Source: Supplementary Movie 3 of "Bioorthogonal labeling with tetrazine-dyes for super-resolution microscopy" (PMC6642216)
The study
The authors characterise 22 tetrazine-dye conjugates that click onto trans-cyclooctene (TCO) groups, and test them for labelling proteins and cell structures in fixed and living cells, including by super-resolution microscopy.

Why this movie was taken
It tests one of two ways of labelling microtubules in living cells. A living U2OS cell was treated with 10 µM Docetaxel-TCO, a clickable form of a microtubule-binding antimitotic drug, for 30 min, then labelled with 10 µM of the cell-permeable dye H-Tet-SiR for 10 min and imaged in fresh culture medium. The single magenta channel is the SiR dye, reporting microtubules carrying the drug. There is one panel, filmed by re-scan confocal time-lapse microscopy. Scale bar 5 µm. The movie plays at 20x speed; there is no clock in the frames shown, and the frame interval and total duration are not stated.

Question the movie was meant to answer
How do microtubules labelled in this way behave over time in a living cell, and is this labelling suitable for following their dynamics?

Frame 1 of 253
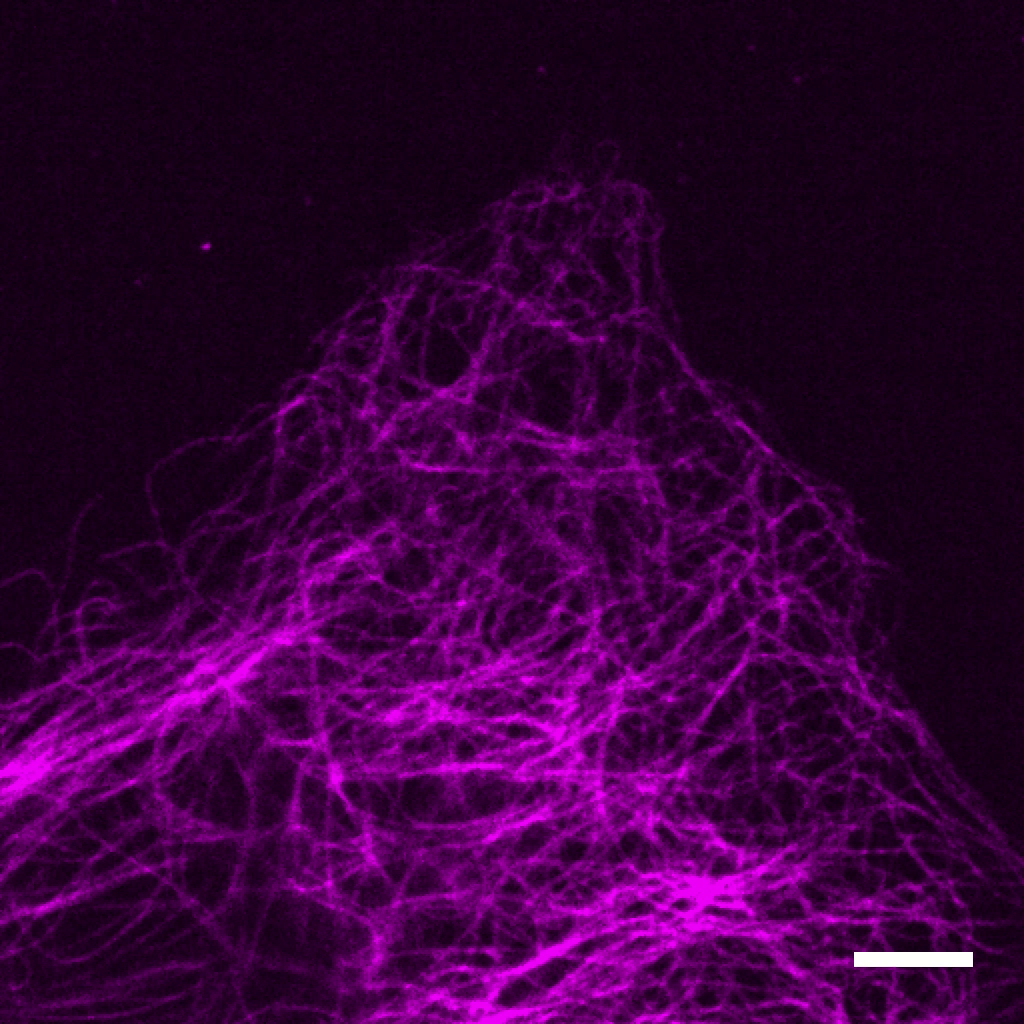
This living U2OS cell holds a dense interphase microtubule array, hollow tubes of αβ-tubulin that carry organelle traffic and help maintain cell shape. In untreated cells, plus ends grow and shrink by dynamic instability as GTP-tubulin is added and hydrolysed, while motors slide and bend the tubes. Docetaxel binds β-tubulin inside the lumen and strengthens contacts between protofilaments, so it resists disassembly. Here its TCO handle has been clicked to H-Tet-SiR, so the SiR signal reports drug-bearing polymer, and the label itself can alter the behaviour being measured. The movie asks whether any growth, shrinkage or movement remains to be followed.

At the start the drug decorates filaments from the cell interior to the tapering protrusion, where single microtubules or thin bundles can be picked out over a low background, so the drug and dye have both reached the polymer. Near the edge many microtubules curve, and some loop back, which suggests they are compressed against the cortex or bent by motors. Deeper in, they gather into thick bundles and two bright convergences. Bundling is a known taxane effect, but overlapping filaments or an organising centre could also produce these, and one frame cannot show whether the ends are still dynamic.

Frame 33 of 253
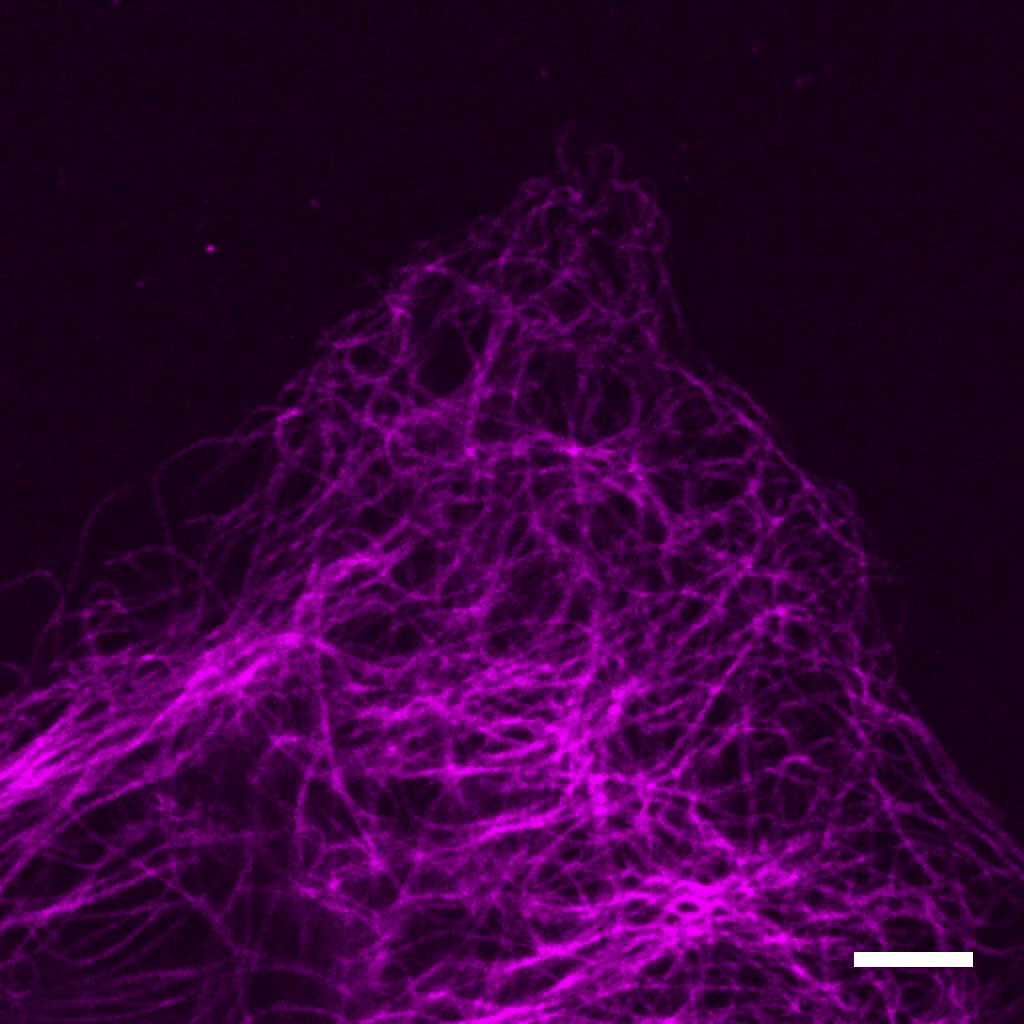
The microtubules remain mobile as polymers despite the taxane: forces in the cytoplasm are sliding and buckling tubes that resist disassembly. Motors are the likely source; in LLC-PK1 cells, dynein rather than myosin drives most local bends (PMC4790857), though actomyosin flow could contribute. Between the interior and the protrusion, fairly straight filaments give way to curved ones around rounded gaps, while the overall outline of the array holds. The rearrangement builds up gradually, and neighbouring filaments move differently, so it is more than whole-cell drift.

The bright convergence deep in the cell keeps its node and radiating bundles, but a pore just under 1 µm wide becomes clear beside the node. Overlapping bundles or an organising centre remain possible.

At the side of the protrusion, a filament that first ended freely now reaches about 1 µm farther along the margin, its new stretch dimmer than the rest, and loops at the tip become clearer. Growth, sliding or movement into focus could each explain this. There is no widespread loss of filaments, as expected for stabilised polymer, so the label reports transport and bending more convincingly than end dynamics.

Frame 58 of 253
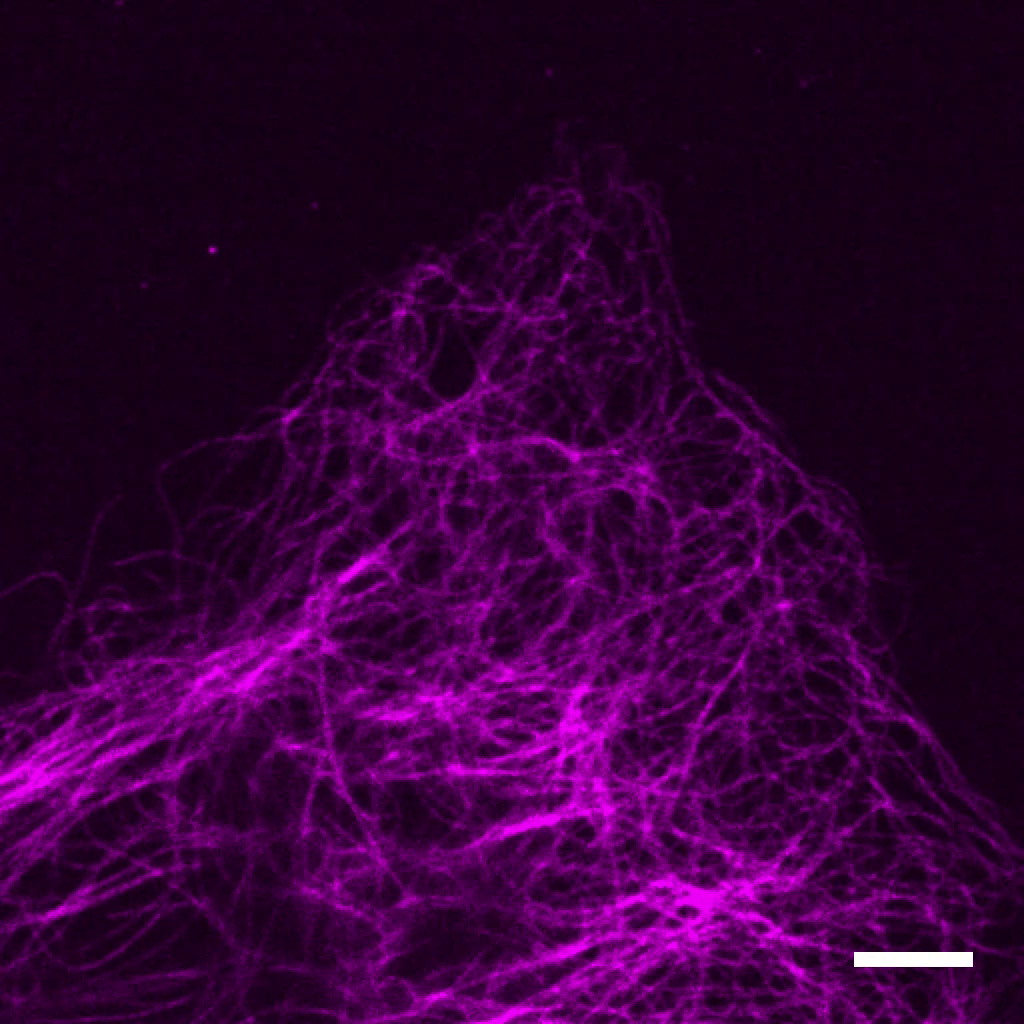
The microtubules keep being rearranged as intact polymers, and forces now draw some of them together. At the flank of the array, the bundle that ended in a bent hook straightens progressively into a thick, straight rod, probably as sliding or tension aligns neighbouring tubes, with taxane-stabilised walls letting them survive it. In the protrusion, a steep strand beside the large gap gives way to one running obliquely beneath it, while the long filaments along the opposite margin barely move. Such local differences fit motors and actin flow acting on separate parts of the network.

The deep convergence hardly changes: its node stays bright, bundles still radiate from it, and the small pore beside it stays open. That steadiness leaves an organising centre and a lasting bundle crossing equally possible.

The small tip loop opens out and fades. The marginal filament first reaches almost to its neighbour, then its visible end draws back by about 1 µm, leaving a free end. Shortening, sliding back or leaving focus could explain this, so it is not proof of depolymerisation; bending and bundling remain the clearest readout.

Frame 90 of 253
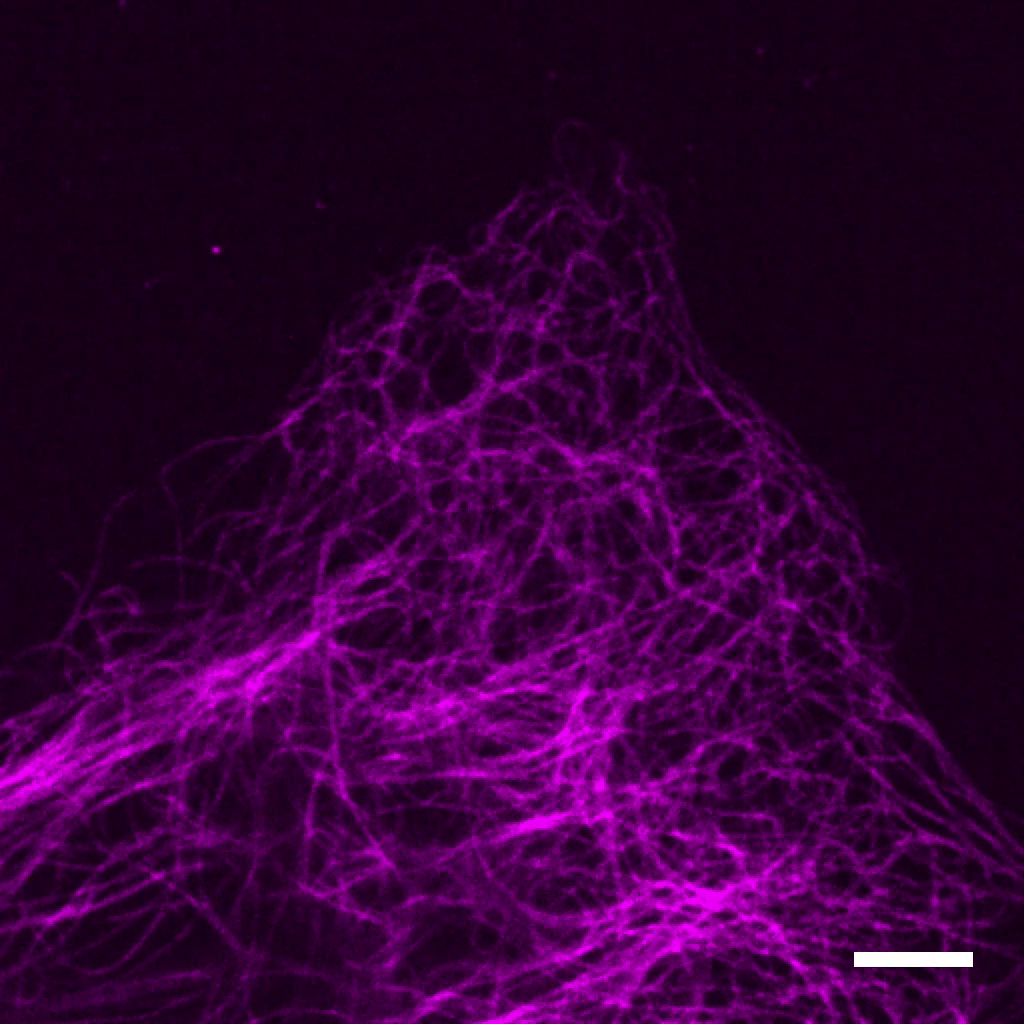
The taxane-stabilised microtubules now come apart as readily as they gathered, and one of them loses its outer end. Outside the flank, an arched outlying filament that ran to the edge of the recorded field shortens from its tip along a nearly fixed path. The arch creeps back by about half a micrometre over some 20 frames, then loses about another micrometre in the last two, leaving a short stub. This fits end disassembly or breakage, though sliding back along its own track or tilting out of focus could look alike; the label does not separate them.

The thick rod at the flank bends, then splays into thinner curved strands that still converge on the same bright base. Its tubes were probably held together loosely, so the straightening was a passing state. Deeper in, a long steep strand beside the interior disappears about midway while its neighbours persist.

In the protrusion, the oblique strand below the large gap becomes longer and straighter. At the tip, the filament beside the old loop has curled over into a new, larger arch. The interrupted marginal filament reaches slightly farther again, so its retreat was not lasting.

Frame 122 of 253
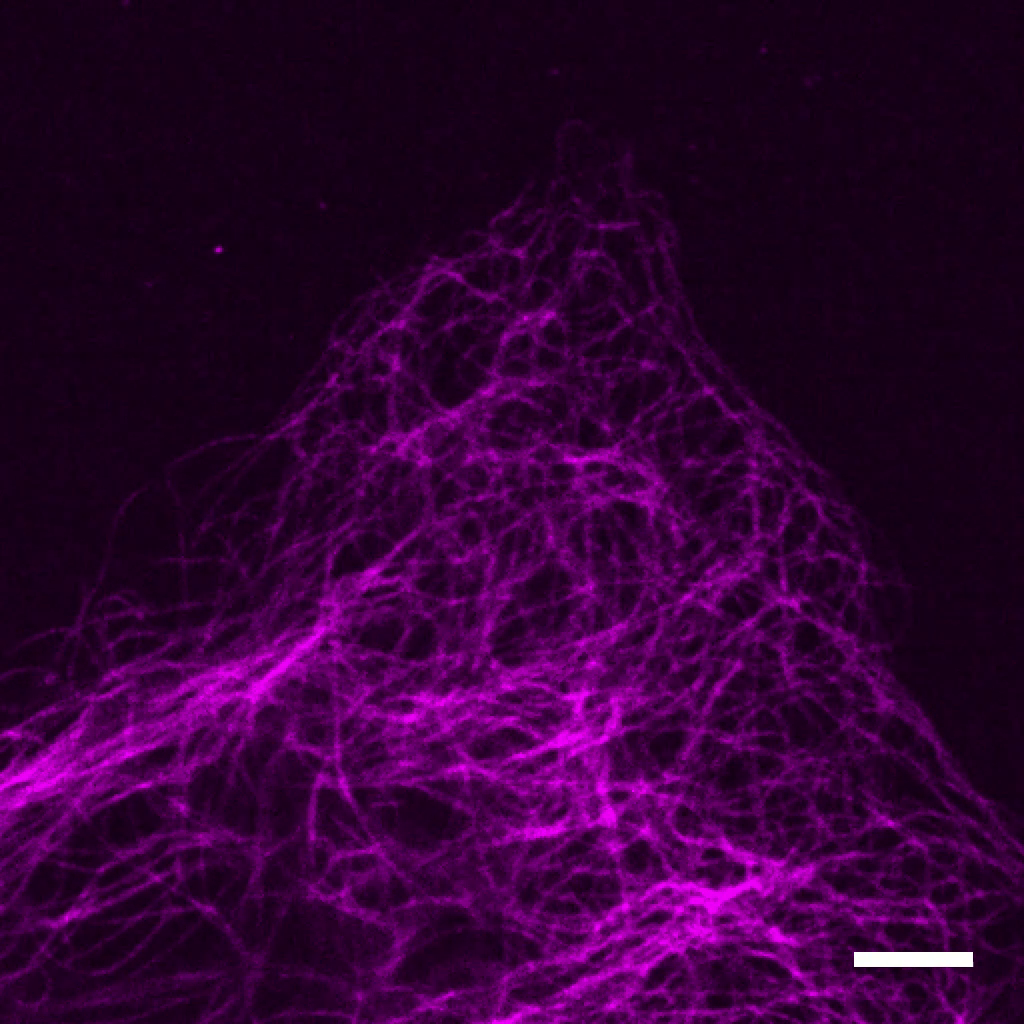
The stabilised network keeps trading local bundles while its larger scaffold persists, as expected if motors and actin-driven forces slide long-lived tubes past one another. At the flank, the splayed strands partly regroup into a curved bundle that bends up from the same base, so this assembly has now straightened, opened and partly gathered again, which supports loose, reversible association.

Deeper in, the short bright rod beside the steep central bundle holds at first, then thins and frays over the later part of the interval, while the central bundle itself stays. Its tubes probably dispersed or tilted out of focus; depolymerisation of that one bundle cannot be excluded. Toward the opposite flank, oblique strands become more aligned, and the deep focus persists with extended arms.

The outlying marginal filament keeps its arc, with its free end close to the neighbouring filament. The filament that shortened earlier does not recover and stays a dim stub, while another below it, arching out toward the margin, straightens into a long outward run, which fits bending or sliding. The tip arch keeps its form but is slightly fainter, in line with a gradual loss of signal across the whole array.

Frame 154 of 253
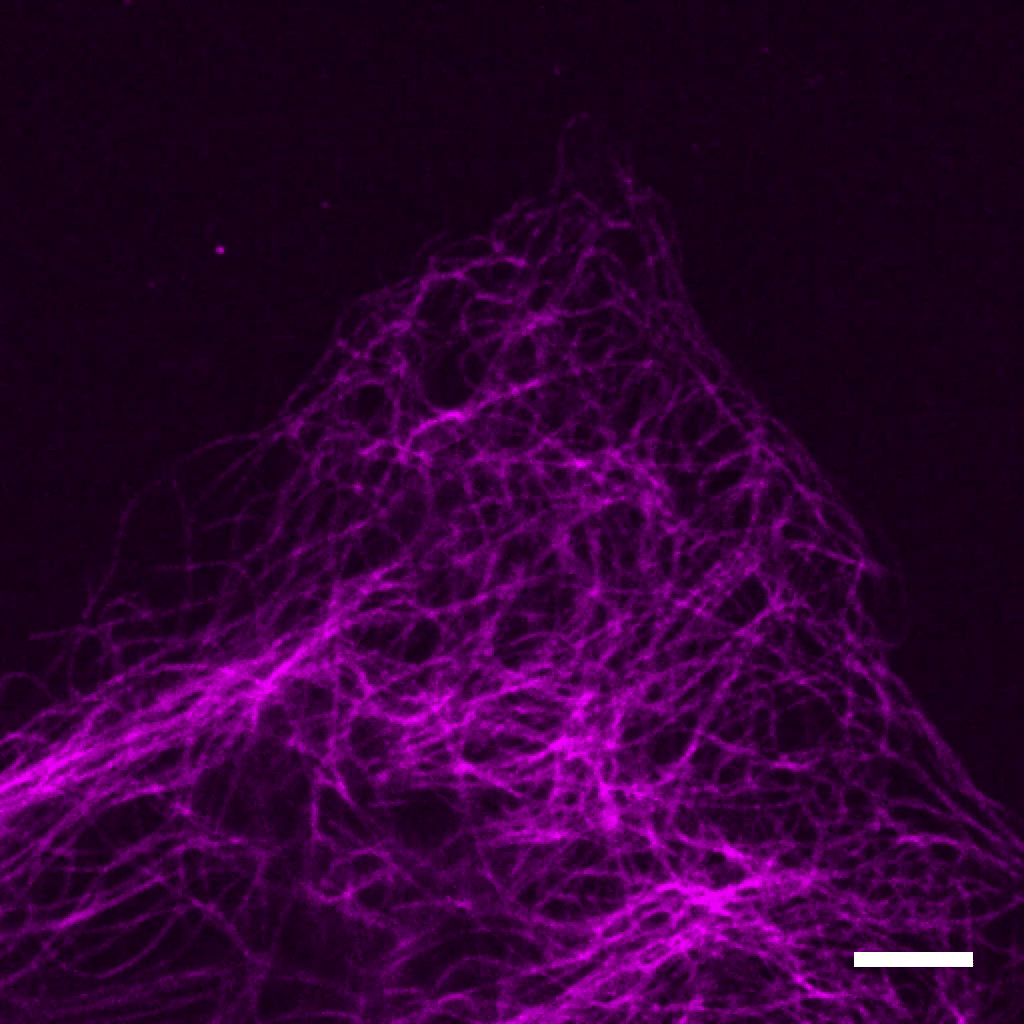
The stabilised tubes are now partly unbundling in the centre while gathering elsewhere, again as if local forces slide and bend them without dissolving the network. The steep central bundle bends and spreads into a looser mesh, and the short rod at its base breaks up into fine strands. Beside it, toward the opposite flank, a short oblique strand lengthens and straightens early in the interval and then persists, probably because sliding or tension brings several tubes into line.

Below the large gap in the protrusion, the oblique strand develops a bright, curved segment along the gap's edge, suggesting that bent tubes are stacking there. The flank bundle loosens slightly near its splayed end, while the deep focus holds.

Outside that flank, the filament running outward to the margin pulls in by about a micrometre within a single frame and swings straighter, then shifts back and forth, so sliding or release of a held tip is more likely than plus-end growth. The marginal filament creeps forward until it meets its neighbour and closes the arc; growth, sliding or focus could each do that. The tip arch grows fainter, but most of the scaffold stays labelled, allowing rearrangement to be followed.

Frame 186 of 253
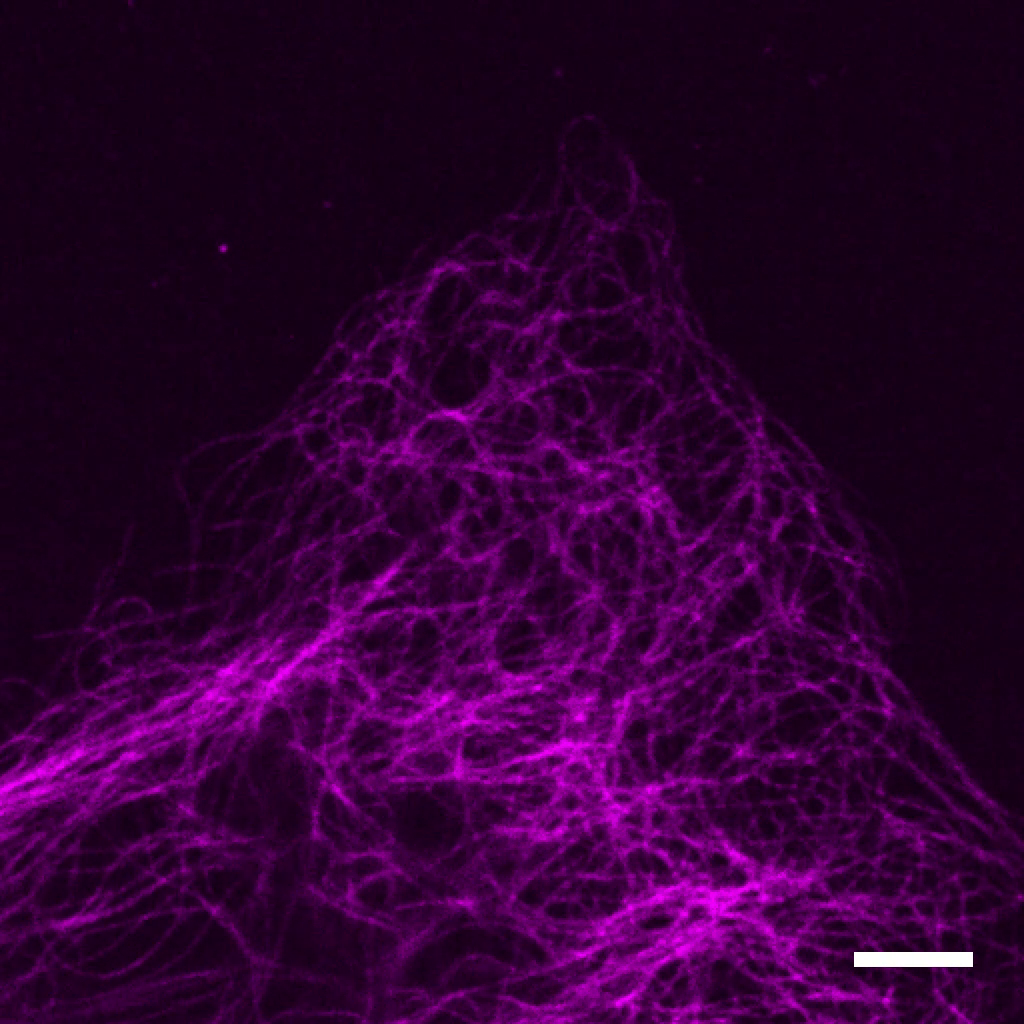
Most of the stabilised tubes are again redistributed between bundles, but one at the margin now loses its end abruptly. Early in the interval the closed marginal arc comes apart: the filament on its outer side loses roughly 2 µm from its far end within about four frames, and the new, shorter end then holds its place while its neighbour and the filament beside it stay visible. A loss this fast and lasting is poorly explained by bleaching. Breakage with loss of the far piece, rapid disassembly, or a sudden tilt out of focus could each cause it, so some stabilised microtubules may still shorten.

At the flank, the splayed end gathers into a narrower, straighter strand. Toward the opposite side of the interior, the short oblique strand that had lengthened thins into the mesh, and the lower end of the central bundle spreads. A long, straight filament becomes clear beneath the mesh, along the edge of a rounded gap; an organelle may be excluding tubes there.

In the protrusion, the oblique strand breaks into curved meshes, but its bright segment still hugs the large gap. The tip arch sharpens and nearly meets the upright filament beside it, so its earlier fading was not simply bleaching. The deep focus holds.

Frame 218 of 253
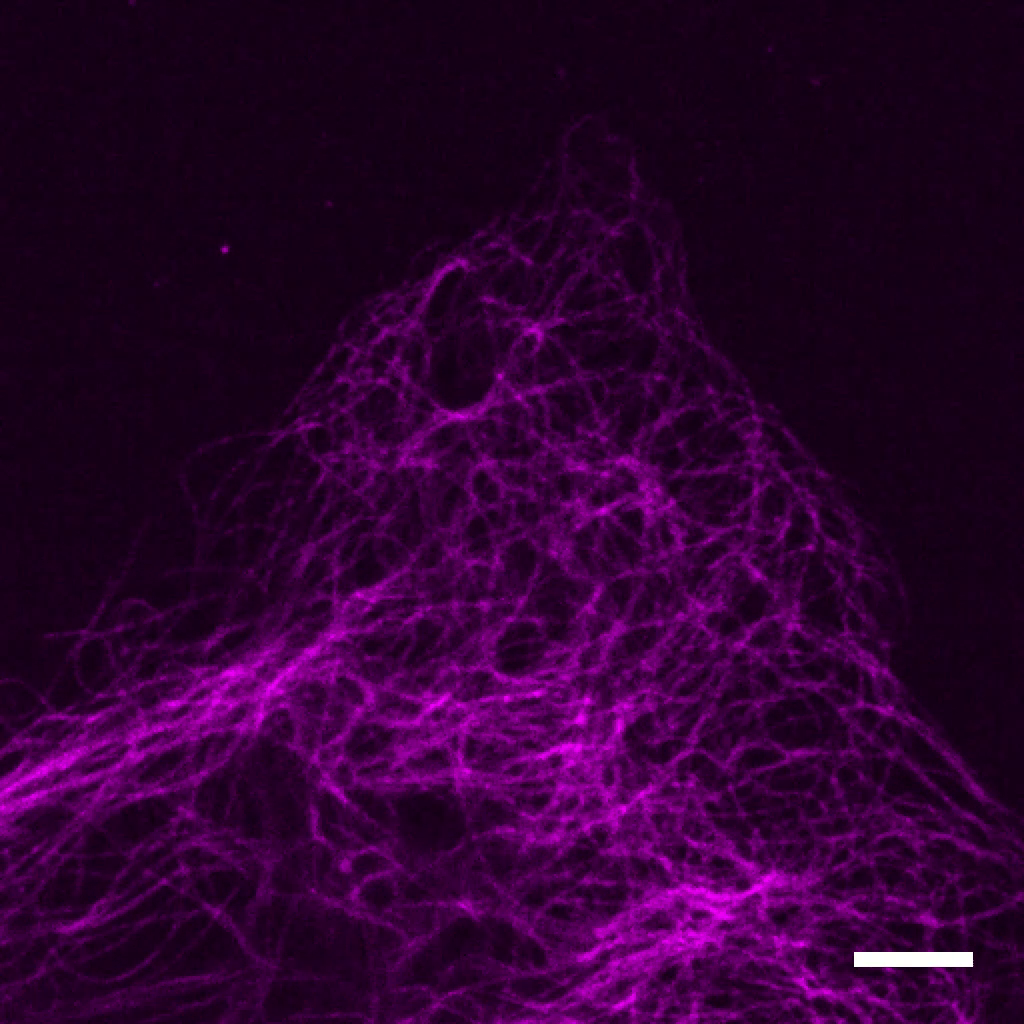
The stabilised tubes shift toward dispersal, with several bundles loosening while the array as a whole stays intact. This fits weakly held tubes being pulled or slid apart. The narrow strand at the flank stays fairly straight for most of the interval, then bends and frays near its inner end, while its base remains bundled. The deep focus spreads into a more diffuse mesh, although the small star of filaments near the opposite flank keeps its centre. In the central interior, an oblique strand gathers midway, then breaks up again, so alignment here is short-lived.

In the protrusion, filaments beside the large gap move aside, leaving a longer opening bordered by smoothly curved tubes. An organelle could be pushing them out, but none is labelled.

The shortened marginal filament does not regrow and loses no more, and the outward-projecting filament also changes little, so these ends are paused, as a taxane would favour. At the tip, the arch now meets the upright filament beside it, but their junction becomes kinked. The array dims slightly and evenly without losing sharpness, as bleaching or dye loss would cause, so the local unbundling is probably real.

